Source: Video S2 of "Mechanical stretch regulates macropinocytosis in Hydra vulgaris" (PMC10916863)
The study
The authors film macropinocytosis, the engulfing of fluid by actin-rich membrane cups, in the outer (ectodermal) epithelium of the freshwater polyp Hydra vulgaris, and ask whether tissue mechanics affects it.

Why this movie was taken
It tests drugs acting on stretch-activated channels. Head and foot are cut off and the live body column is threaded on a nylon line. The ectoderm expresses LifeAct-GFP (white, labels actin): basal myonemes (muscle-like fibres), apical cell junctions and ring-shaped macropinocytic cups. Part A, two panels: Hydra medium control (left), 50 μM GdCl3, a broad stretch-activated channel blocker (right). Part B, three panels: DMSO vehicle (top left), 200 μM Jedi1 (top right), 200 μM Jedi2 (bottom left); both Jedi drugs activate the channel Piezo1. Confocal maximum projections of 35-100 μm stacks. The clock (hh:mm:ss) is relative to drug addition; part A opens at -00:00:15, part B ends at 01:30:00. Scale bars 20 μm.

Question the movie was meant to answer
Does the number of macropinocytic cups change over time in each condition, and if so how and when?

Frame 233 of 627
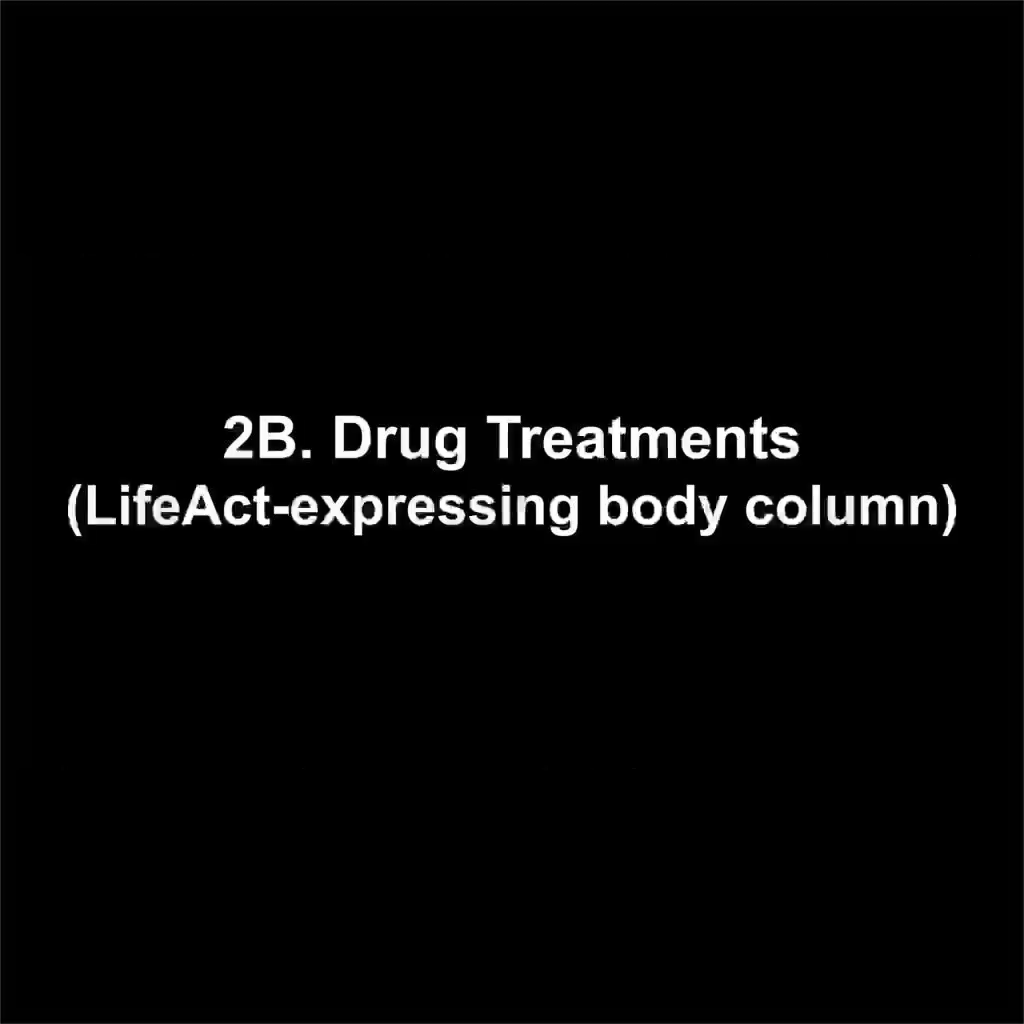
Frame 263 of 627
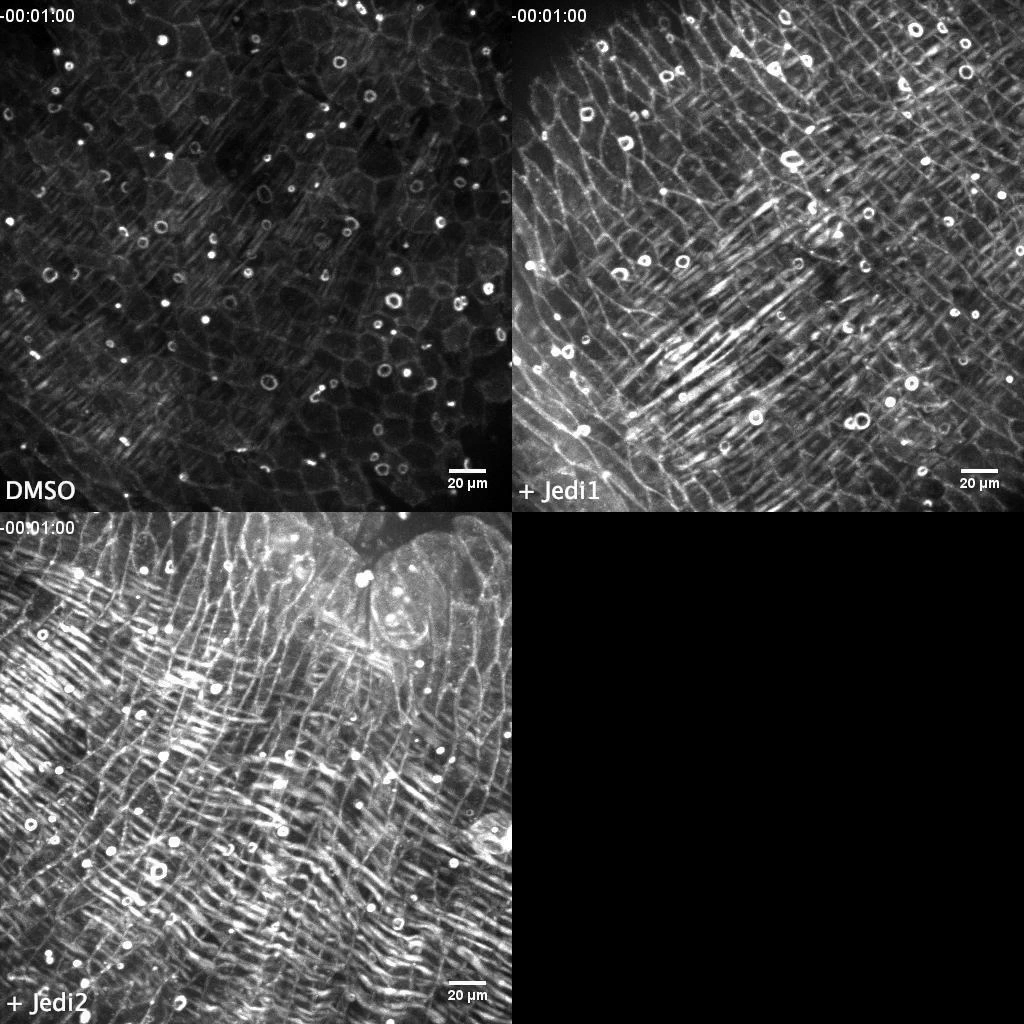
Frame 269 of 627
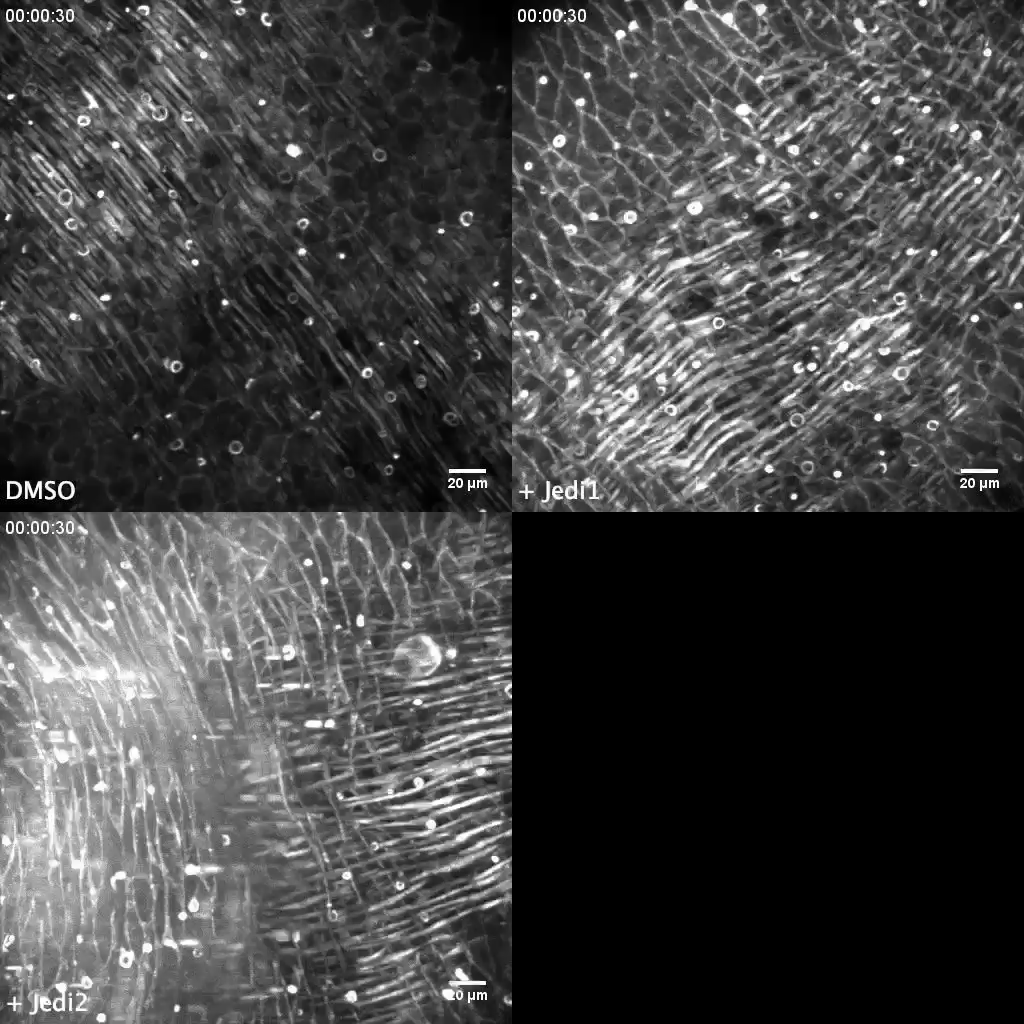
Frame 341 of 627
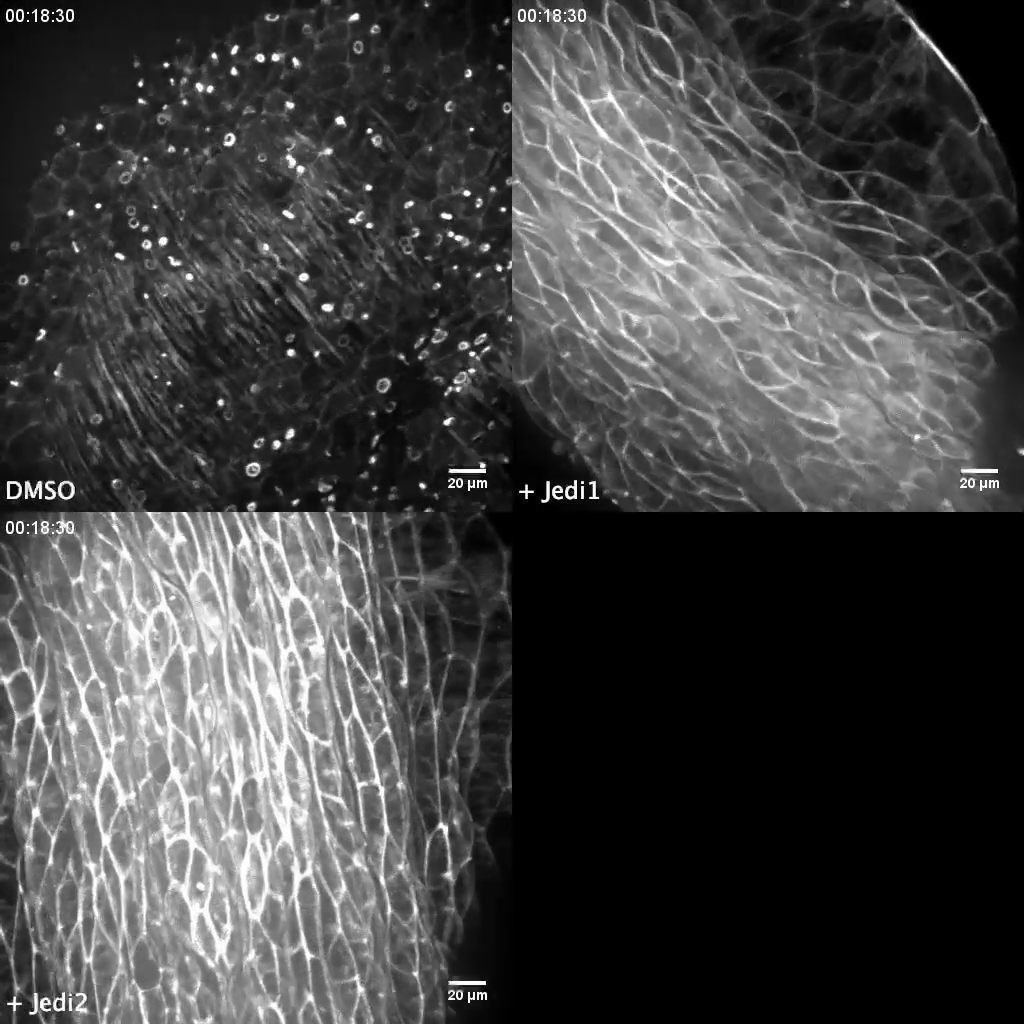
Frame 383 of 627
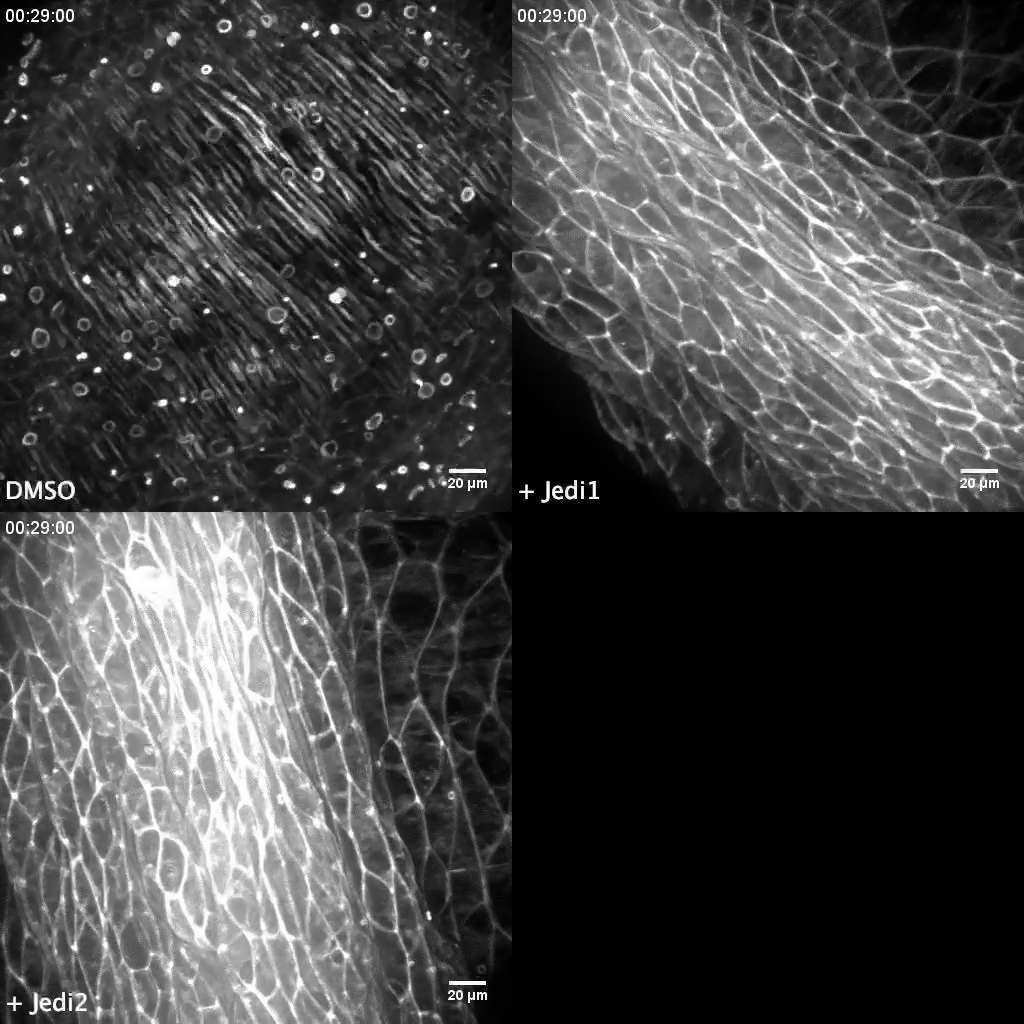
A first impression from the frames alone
Jedi suppression of cups is delayed, nearly all-or-none, and follows the start of tissue reshaping. Seen: at 5:00 cups are still plentiful in both Jedi tissues. By then the Jedi1 field has already changed: thick myonemes form a rounded patch and one corner of the field has gone dark. Almost all cups are lost between about 7:00 and 9:30, together with the exposure of free column edges, and DMSO shows no such loss. Inference: the mechanical response may start before cup loss. The drugs would then act partly through a tissue-level contraction, or a calcium threshold, and not only on each cup locally. A slow drug arrival that triggers both at once is equally possible.

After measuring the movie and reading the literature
Hydra contracts before most actin cups vanish
In the one Jedi1-treated Hydra column filmed, the tissue first contracted about three minutes before most of its fluid-engulfing actin cups were gone, but wide-open cups had already become scarcer before that contraction, and the single Jedi2 column showed lasting reshaping and cup loss almost together, so the film does not show that contraction comes first or causes the loss.

Hydra's outer epithelium constantly forms actin-ringed cups that engulf fluid. The first reader proposed that the Piezo1 activators Jedi1 and Jedi2 remove cups only after the tissue has begun to change shape, so that contraction might be the cause.

The test that matters most cannot be run: no movie has Jedi with contraction blocked, or calcium and actin in one animal. The proxy I could measure, wide-open rings as young cups, went against the proposal in Jedi1. Rings fell from 33 before drug to 9 at 3:30, before the first contraction, while DMSO stayed at 24-28. Hand reading of the gallery gives about 20 falling to 5. Compression after drug addition may exaggerate this, and Jedi2 does not show it.

The visible sequence is otherwise real. In Jedi1 (1 of 1) the tissue contracts between 3:30 and 4:00: junctions narrow at right angles to the myonemes, with cups still abundant. It partly relaxes, then deforms lastingly at 6:30-7:30. The blob count goes 102 at 3:30, 46 at 6:30, 13 at 9:30. In Jedi2 (1 of 1) lasting alignment starts at 6:30 and the count falls from 55 at 7:00 to 6 at 8:00. DMSO rises. A three-minute lag therefore holds in one of two panels, and near all-or-none loss in the other. The detector is noisy, so only large changes count. The dark corner is weak evidence: one was present before drug.

Cups live about 109 s, so counts must trail any block of formation by one to two minutes. That accounts for part of the lag.

In other animals the response is also slow and variable: Jedi1 calcium climbs at 4-6 min, Jedi2 near 10 min in the movie, while the supplementary means peak near 3-4 min. A shared slow trigger explains this without a chain from contraction to cups. Contraction may still contribute: published images show elongated fields and cup loss together, even with calcium depleted, and inflation depletes cups. My earlier counter-example from control tissue was not confirmed by measurement and is dropped.

The paper already says that depletion coincides with contraction and may be its indirect consequence, but plots only 10 and 60 min. What is left is a minute-scale order from one column per drug, inconsistent between drugs. Yoda1 is known to block macropinocytosis in A431 cells. Low interest; replicates with initiation scored in uncompressed data would settle it.

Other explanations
1. Contraction or apical stretch causes the loss (about 25%). For: Jedi1 order of total counts; Fig. S4B by eye, cup loss goes with elongated fields in Jedi1, Jedi2, ionomycin and calcium-depleted Jedi1/2, and calcium-depleted ionomycin keeps cups (single images); inflation depletes cups, n = 3 (Fig. 3C). Against: open rings thin before contraction in Jedi1; cups survive the first contraction; Jedi1 has almost no cups at 57-90 min where some cells look rounder.

2. Calcium alone (about 7%). For: ionomycin suppression needs calcium. Against: Jedi suppresses cups under calcium depletion (Fig. 4E; text).

3. Slow drug arrival triggering everything. Overlaps the best explanation; not separable here.

4. Field shift or handling (about 5% for the lasting reshaping, about 20% for Jedi2 changes before 6:00). Motion is large and an edge was visible before drug, but junctions stretch and both panels end elongated.

5. Defocus or scaling as the cause of cup loss (about 3%): rejected, checks. Compression as the cause of the early ring thinning in Jedi1 remains possible (about 35%).

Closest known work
PMC10916863 (source, opened): same experiment, same coincidence of cup loss with contraction, same caveat that contraction may be the cause. Left as new: only the minute-by-minute order, one column per drug, and not consistent between drugs. PMC9012786 (opened, passages): Piezo1 agonist Yoda1 blocks EGF-induced ruffling and macropinocytosis in A431 cells, needing Piezo1 and extracellular calcium; same direction, but cultured cells, another agonist, no tissue contraction. PMC7452734, PMC8324302, PMC5576072 (not opened; search results only): Hydra contraction, calcium or actin. Searches: checks.

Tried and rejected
Two blob detectors rejected for false hits; the prominence detector kept for relative change. Script failure. First ring script gave no output; rerun faster and checked in a gallery: many false hits on myonemes, mostly in Jedi2, so Jedi2 ring numbers are by eye only. Dropped from my earlier version: that control cells elongate at 29-33 min while cups increase. By eye they look stretched, but measured anisotropy there is only 0.23-0.32 along about 114-122 deg, below the 0.46-0.53 of 0:30-10:30 along the same axis, probably myonemes, and ring counts are flat at 23-27; the measure did not confirm it. S4A Jedi2 shape after about 10 min is unreliable because brightening alters the mask. S3 has no Jedi.

